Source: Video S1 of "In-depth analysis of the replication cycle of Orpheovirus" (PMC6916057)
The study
The authors infect the free-living amoeba Vermamoeba vermiformis (ATCC CDC19, grown at 32 °C) with the giant virus Orpheovirus, whose ovoid particles are about 1 µm long, and follow the infection by light, immunofluorescence and electron microscopy, with counts of cells and particles.

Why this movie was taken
It belongs to the description of what infection does to living host cells. In the related light-microscopy experiments, monolayers were infected at a multiplicity of 10 and looked at 1, 3, 6, 9, 12 and 24 h after infection, beside uninfected controls. The movie's own multiplicity, time points, panel layout and scale are not stated, nor whether a control is included. No fluorescent marker is mentioned for it. The caption says playback is not accelerated. A clock is printed at top right (00:00 at the start; units not stated). The black opening frame with a banner and the closing logo come from the editing software (Filmora 9) and are not data.

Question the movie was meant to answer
Does Orpheovirus infection alter the shape or movement of the amoebae, and if so, how and when?

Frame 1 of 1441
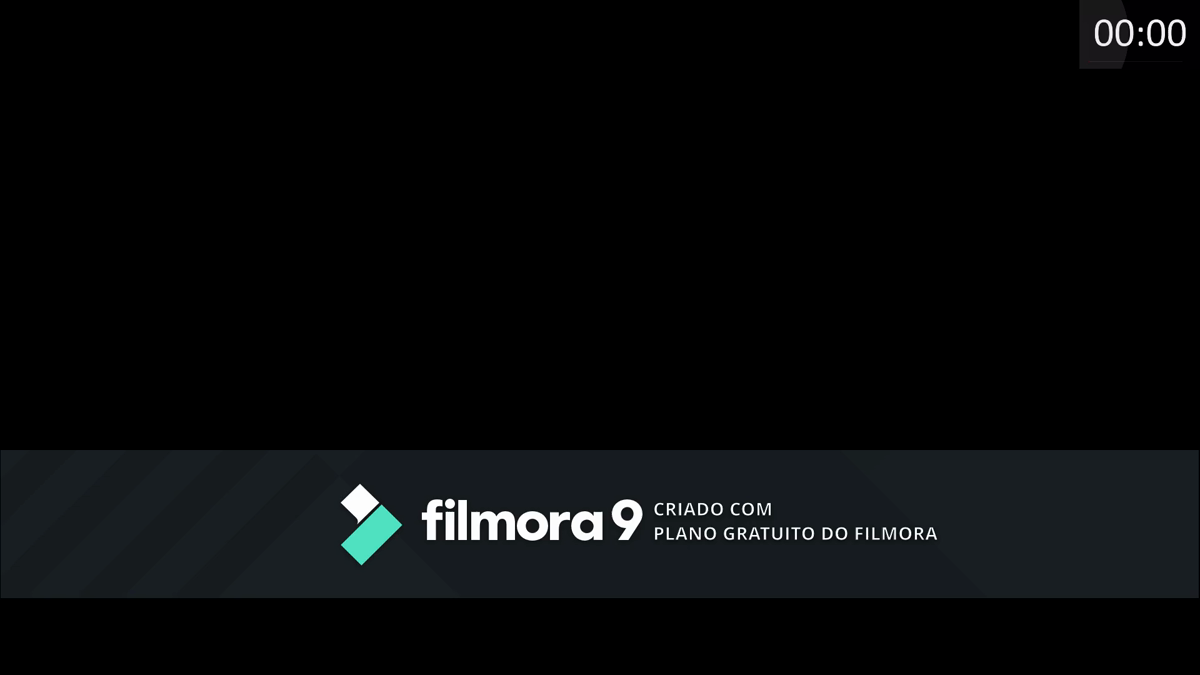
Vermamoeba vermiformis is a small free-living amoeba that lives by crawling and eating. In healthy trophozoites, as known from other work, actin polymerises beneath the leading membrane and the contracting cortex drives cytoplasm forward, so the cell usually advances as an elongated slug with a clear front. A contractile vacuole expels excess water, and phagocytosis takes in bacteria. That appetite is also a weakness: giant viruses of amoebae, with particles about the size of a bacterium, are commonly engulfed like prey. Orpheovirus, at about 1 µm, probably enters this way, then opens its particle, delivers its genome and builds a factory in the cytoplasm.

The experiment asks whether that takeover disturbs the machinery of shape and crawling. Rounding, loss of pseudopods or detachment would suggest a failing cortex or weakened adhesion, though stress or encystment can also round an amoeba. Because playback is not accelerated, crawling speed can be judged directly, but an infection lasting hours can only appear in brief samples.

No amoeba or virus is visible yet: the clock reads 00:00 over an editing title. The cells' starting shape, motility and stage of infection therefore remain unknown, and the first live frames must supply the baseline.

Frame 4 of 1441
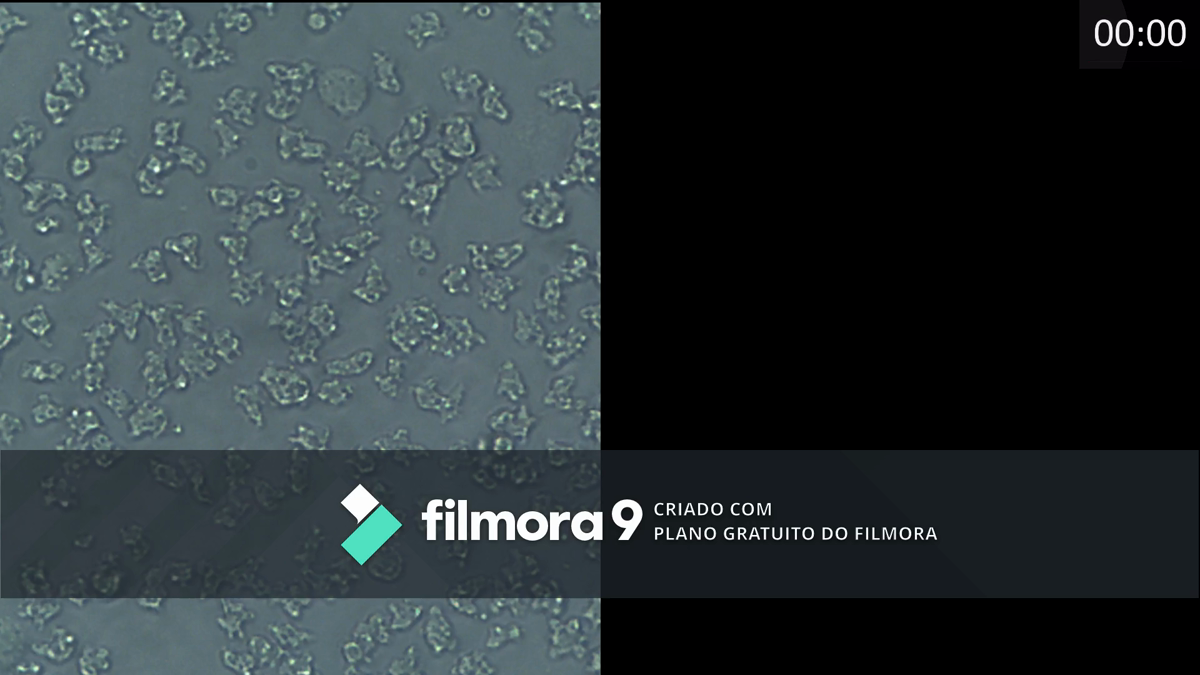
The amoebae are spread and gripping the substrate, with cortices that hold out several protrusions at once. In this first live view most cells are angular or lobed, often drawn into short points. A cell without adhesion or actin support would tend to be pulled round by its own cortical tension, so these outlines suggest that both systems are working in most of the population. Clear round spaces inside many cells are probably vacuoles, contractile or digestive, among refractile granules.

Only a few cells have the elongated slug form I described as usual, so that is a poor baseline for this crowded culture. A few small cells are compact, and one large, pale, granular cell is round, perhaps swollen or dying, though one such cell does not establish a viral effect.

The panel is unlabelled, so it could be a control or an early infection. Individual virions cannot be identified, and motility cannot yet be judged.

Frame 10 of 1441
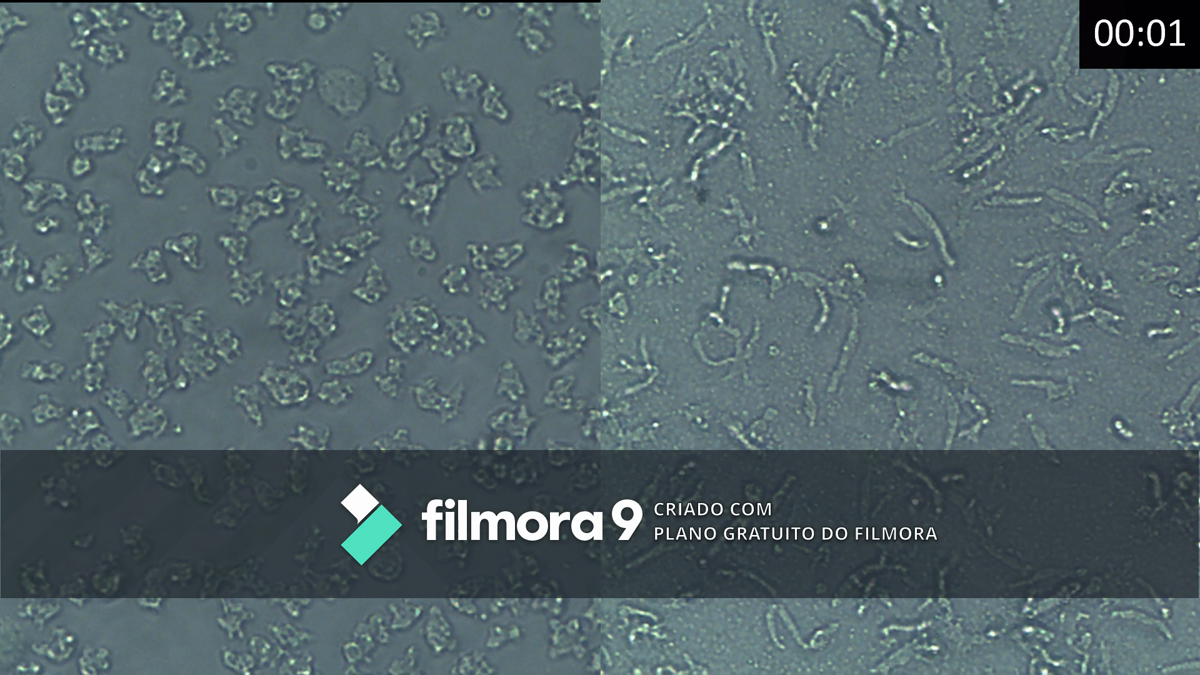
The two amoeba populations are organised very differently, though nothing says which one is infected. In the newly revealed panel most cells are long, narrow rods or curved threads. Some look branched, but may be touching neighbours, and one curls almost into a ring. A cell this narrow needs a polarised cortex that confines protrusion to its ends, or else adhesions that hold it stretched after retraction has failed. Motion will help separate an active crawler from a stretched, stalled cell.

Many fine granules lie between these cells, while the lobed population sits in clearer medium. They could be released or added virions, but also debris or bacteria. That hints at infection here, yet elongation is normal for this species, so the lobed cells could instead be the altered ones. I dismissed the slug form as a baseline too early.

The lobed cells barely change, but only about a fifth of a second has passed although the clock has ticked to 00:01, far too short to show whether crawling is impaired.

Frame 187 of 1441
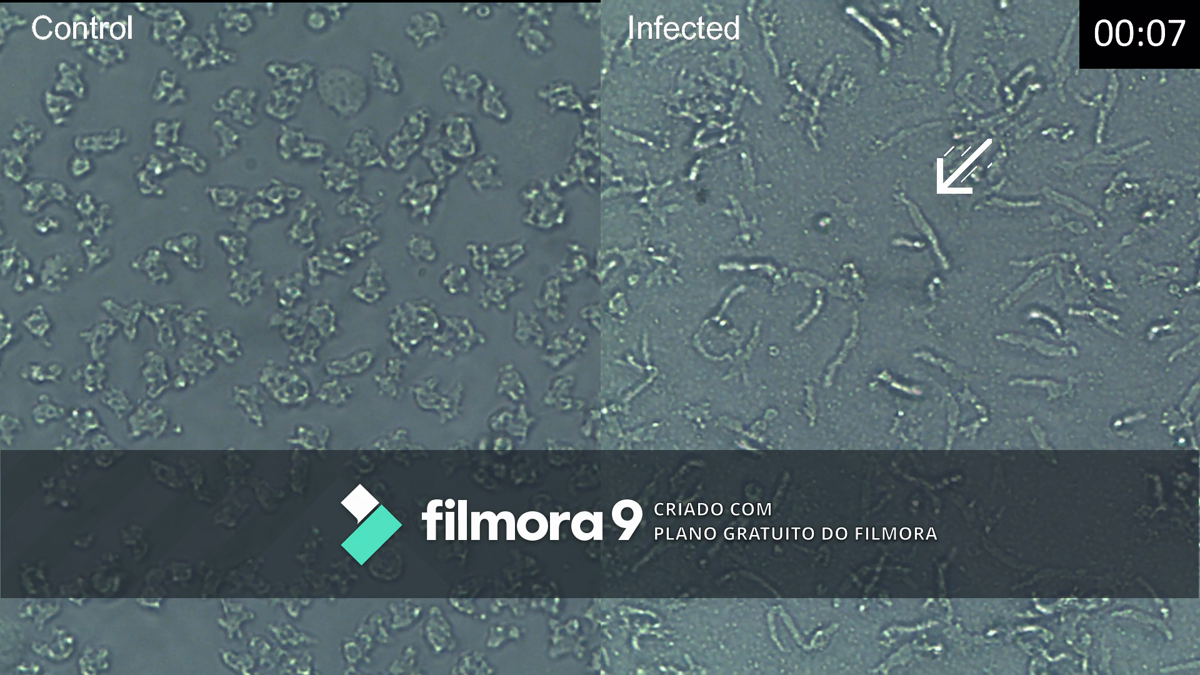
The infected amoebae are the long, narrow ones, and they are already swinging and tipping: the new labels settle this and rule out my suggestion that the lobed cells might be the altered population. Over about six seconds a thread beside the ring-like cell swings into a longer arc, a rod on the other side leans over, and a compact bright body near the arrowed cell draws out into a short hooked rod, probably an upright cell tipping down. The long arrowed cell shifts only a little. The fine granules around them mostly jitter, with just a slow common drift, so neighbours that change so differently are not simply carried along; their cortical actin and myosin may still be working.

The lobed controls keep their places and alter their outlines only slightly, so infection here has not simply paralysed or rounded the host. Virus-induced changes in cortical polarity or adhesion could favour elongation, but so could lower crowding or culture conditions. The infection stage is still unstated, and the granules between infected cells remain unproven virions.

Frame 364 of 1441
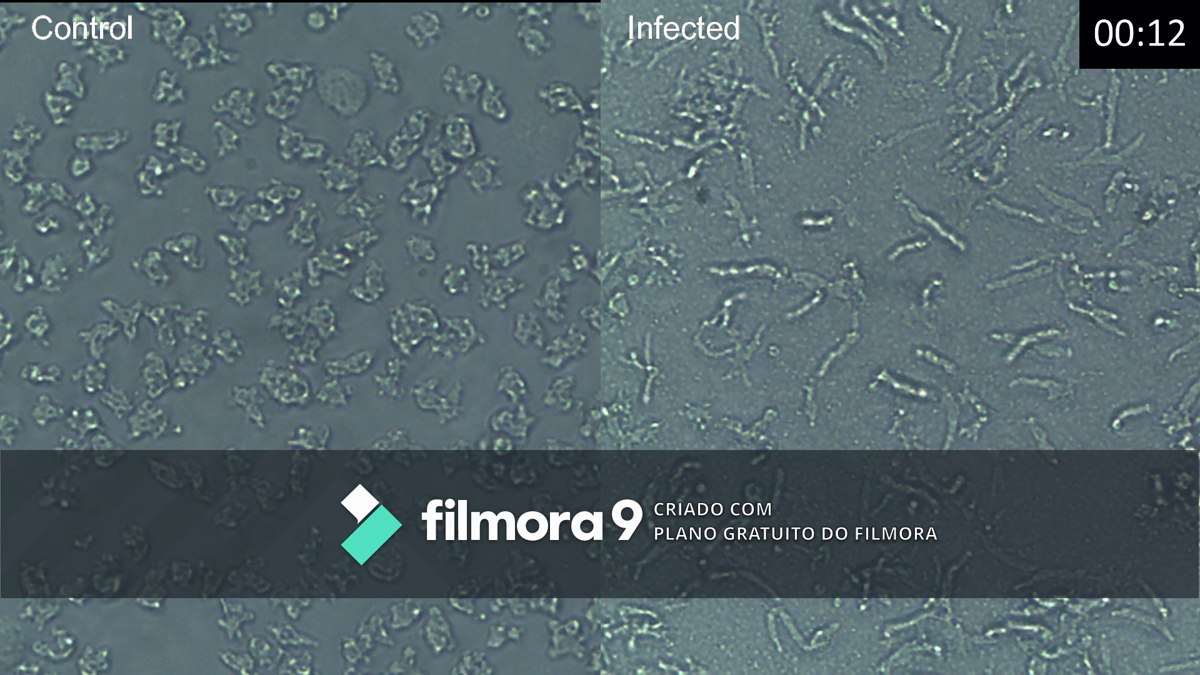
Several infected amoebae are now pivoting as fairly stiff rods, which suggests that they are held to the substrate at only part of their length. The arrowed cell keeps its upper end nearly in place while the other swings steadily through roughly 20 degrees in about six seconds. The short rod beside it turns the same way, but one beside the ring-like cell turns the opposite way. The long thread near that rod bends increasingly at a knee, its upper stub staying put, so it is either one flexing cell or two joined bodies. A compact bright cell nearby becomes a short rod, perhaps tipping from upright to flat, though true elongation is possible.

Swinging without much change of outline does not prove working actin and myosin, because weak adhesion plus flow could produce it. The granules in this focal plane, however, drift several times more slowly than the arrowed cell's free end and the other way, which makes flow a poor sole driver. The thread at the ring also bends and kinks, which fits active contraction, or passive flexing.

The lobed controls stay in place with only slight changes of outline, consistent with broader attachment. Infected cells thus move more here, but swinging is not crawling, and no clear sustained advance is seen.

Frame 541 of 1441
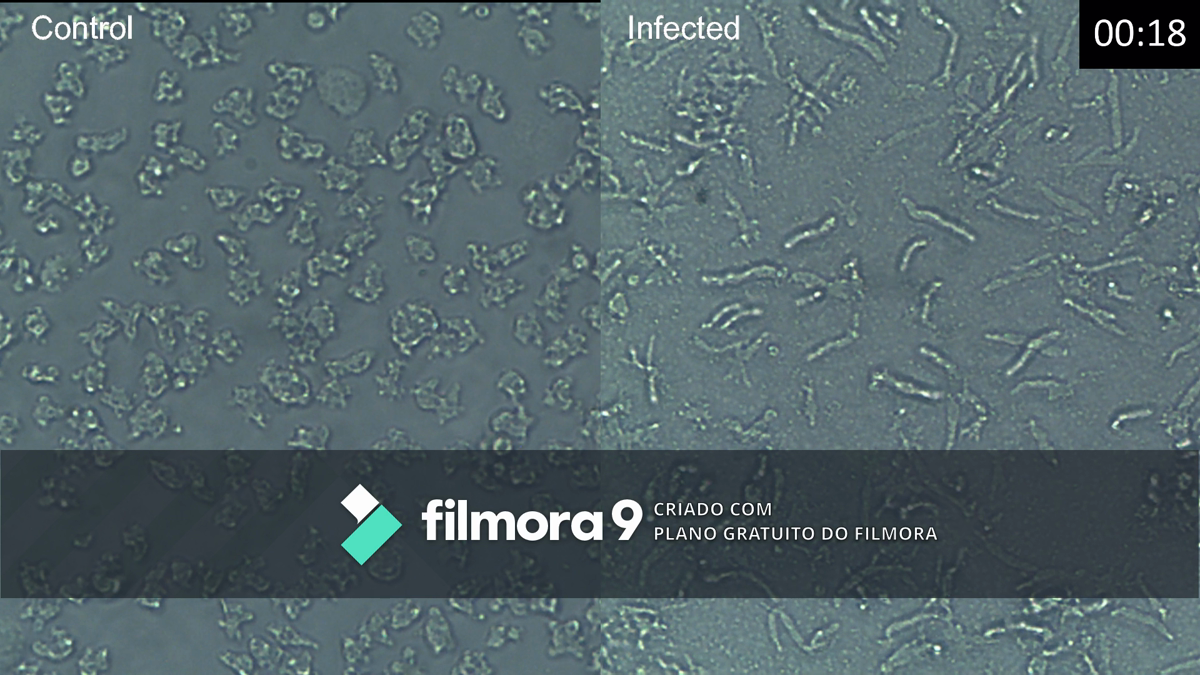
The infected amoebae keep swinging as loosely held rods, and some probably tip up or down relative to the substrate as well. The short bright cell nearly doubles in apparent length over about six seconds while it turns, as the rod near the old ring shortens and dims. Beside the branched cluster farther off, a short bright body gives way within about a second to a long rod lying flat. Such opposite and sudden changes fit rods tilting into and out of the focal plane, though real stretching and contraction are possible.

The newly arrowed thread swings away from the cell at its lower end: it turns about the knee near its upper end, while the lower neighbour stays put. The gap opens within about a second and then widens steadily, so these were probably two cells lying end to end; nothing shows one cell dividing. The "ring" I described likewise opens into two parallel rods above a fainter thread, so it was probably overlapping cells, weakening my case for active bending.

Other rods also turn, among them the hooked neighbour of the first arrowed cell, which swings much steeper, while several scarcely move. Attachment therefore seems uneven among infected cells. The controls keep their places, and crawling remains unproven.

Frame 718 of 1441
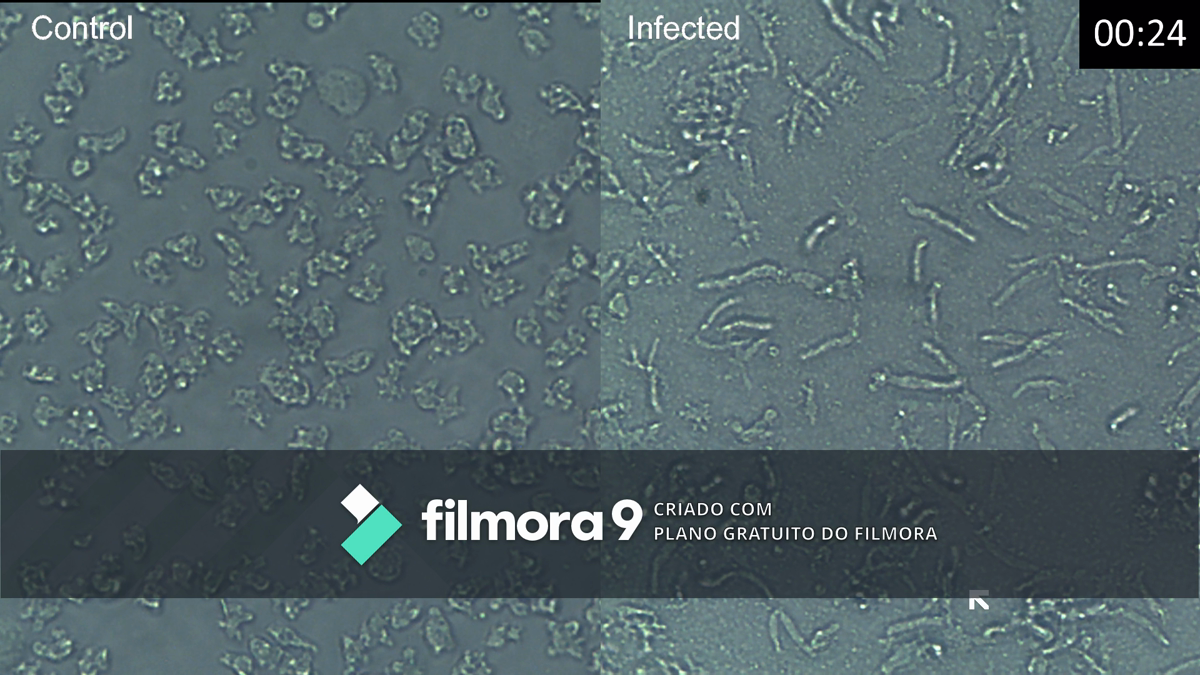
The infected amoebae still move as loosely tethered rods, and the pattern increasingly suggests rocking rather than crawling. The short cell that lengthened earlier now shortens over about six seconds, brightening and turning steeper. This near reversal fits a rod tipping back out of the focal plane better than sustained growth, although contraction remains possible. Its hooked neighbour gradually straightens, through true unbending or because a stiff, curved cell is rolling about its long axis.

The pair from the old ring opens like a hinge, spreading at one end while staying together at the other. I called them two rods, but one folded or forked cell is also possible. The arrowed thread shifts only slightly, so it is probably held more firmly.

Nearby rods rotate in different directions, while the granules between them jitter with only a slow drift in one common direction. One uniform current in this plane is therefore a poor explanation; active cortical tension, or faster flow reaching raised ends, could contribute. The controls hold their places while altering their outlines a little, so infection is associated with looser attachment here rather than with demonstrably faster locomotion.

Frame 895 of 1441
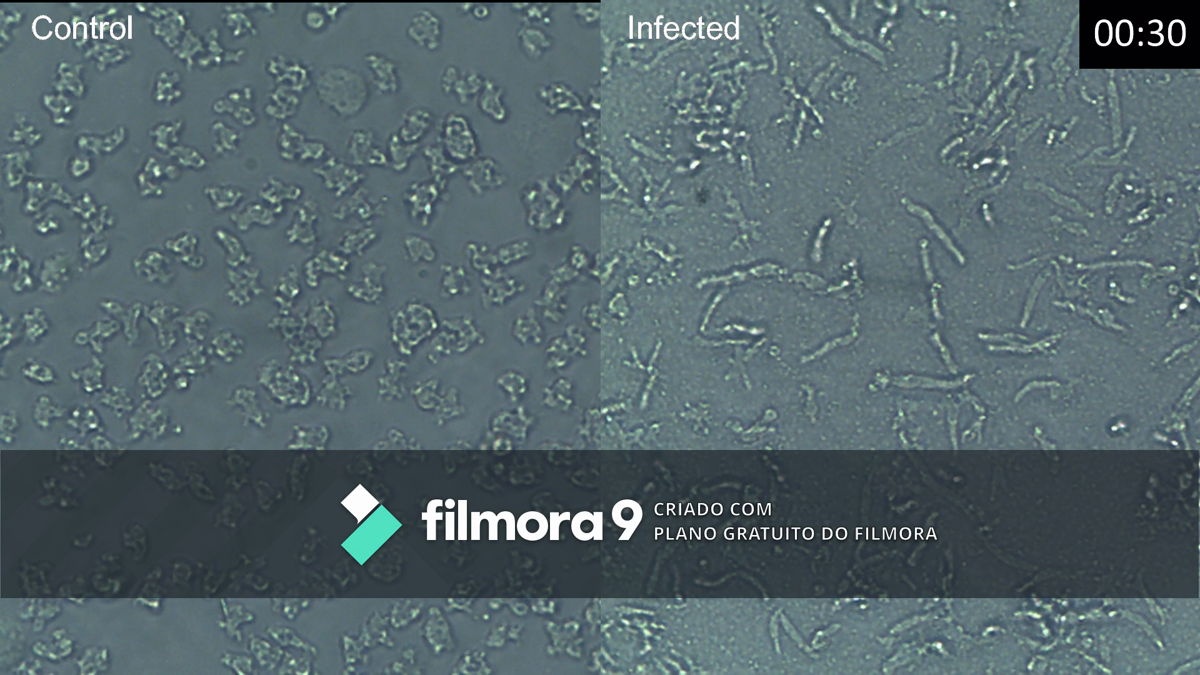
The infected amoebae keep pivoting from one end as tethered rods. Over about six seconds, the short rod, the straight rod beside it and a pale rod farther off all turn steeper; the pale one swings steadily through more than 30 degrees. They rotate in different senses, yet all three free ends sweep toward the same side, as rods anchored at opposite ends could in one flow. The granules in the medium do drift slowly toward that side, but several times more slowly than the pale rod's tip. A current may therefore bias these swings, yet it would drive them alone only if raised ends reach faster fluid. The open pair closes to nearly parallel as its free arm moves the opposite way, which flow explains poorly and active cortical force could explain better.

Two other infected rods shorten into compact, bright bodies, one of them stepwise, which fits tipping up on end better than rapid contraction. The controls still hold their places, reshaping only slowly. Infection thus continues to coincide with poor anchorage in this sample, and none of the infected cells shows directed crawling.

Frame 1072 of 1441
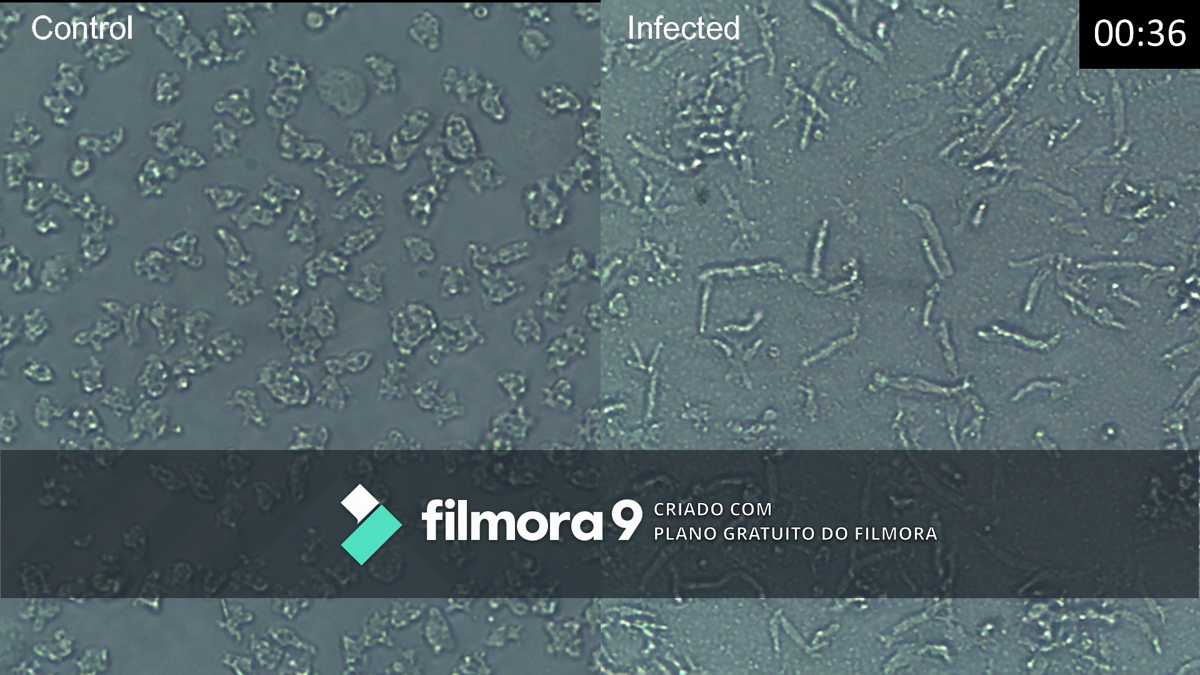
The infected amoebae go on pivoting about partial attachments, and their opposing swings again argue against one uniform current. The straight rod turns about 15 degrees steeper in six seconds, its upper end nearly fixed, while the neighbour below swings its own free end toward it until the two lie side by side. The end-to-end chain there gradually comes apart at its joints, so it was several cells in contact, not one long thread. The granules still drift slowly in one common direction and show no eddies that would bring neighbours together, so residual cortical force, or flow acting on raised ends, are the remaining drivers of this converging motion.

The short rod lengthens again by about a third, repeating the rise and fall expected of rocking through focus. The open pair closes until it looks like a single curved rod, through overlap or refolding, and its tips begin to part again at the end. The newly arrowed, kinked cell scarcely moves, so anchorage still varies from cell to cell.

The controls keep their places while slowly changing outline. No infected cell shows net crawling or lyses. One beyond the open pair stays a compact bright point, which could be a rod on end or a cell rounding up.

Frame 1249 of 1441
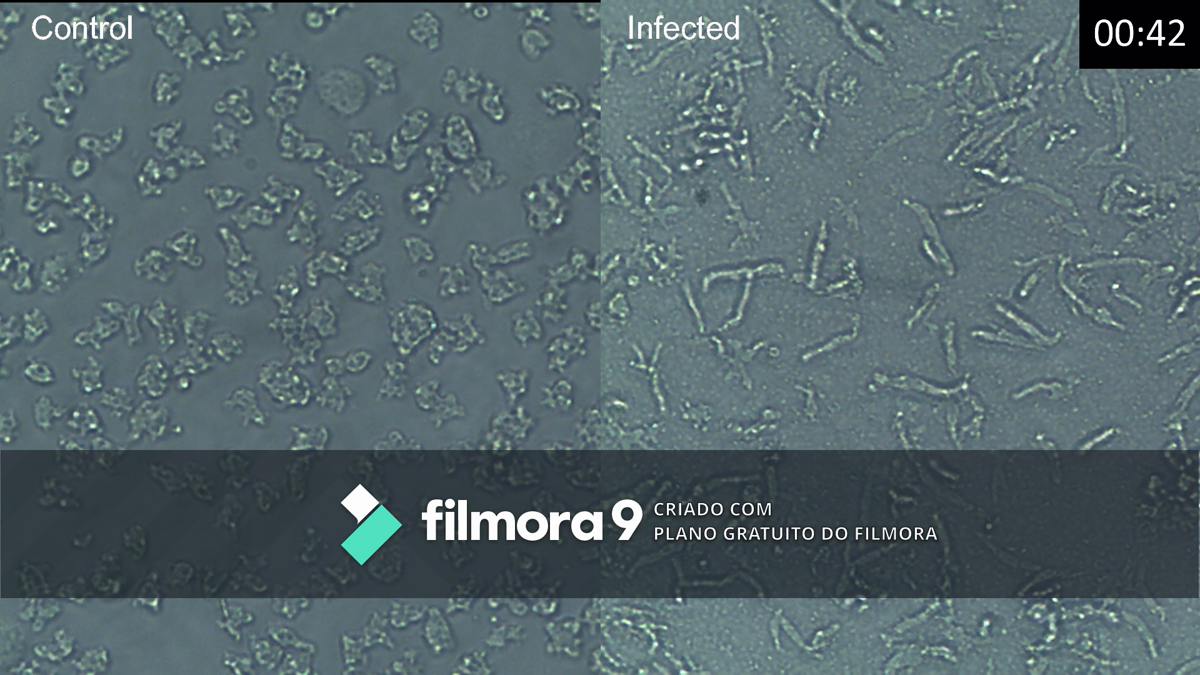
The infected amoebae still swing and rock about partial attachments, with reversals that fit loose tethering better than progressive reshaping. The pair that had closed into one apparent curved rod reopens like a hinge, mostly within three or four seconds, while its shared end stays nearly in place. The closure was therefore probably overlap, although a single folded cell remains possible.

Two compact bright cells lie down and lengthen over six seconds, while the pale rod shortens markedly and brightens at its free end. Tilting through focus explains both without rapid growth or contraction. Near a long horizontal cell, one rod pivots about its lower end as its upper end swings away, and a short bent neighbour lengthens and swings up against that cell, whose own end curls over. The bent neighbour moves against the slow drift of the granules, and the curl is a change of shape rather than a swing, so cortical force is the likelier driver here, though unproven.

The arrowed cell only flexes slightly, so its anchorage seems firmer. The controls stay in place and reshape slowly. No infected cell shows sustained crawling, so looser adhesion remains likelier than enhanced motility.

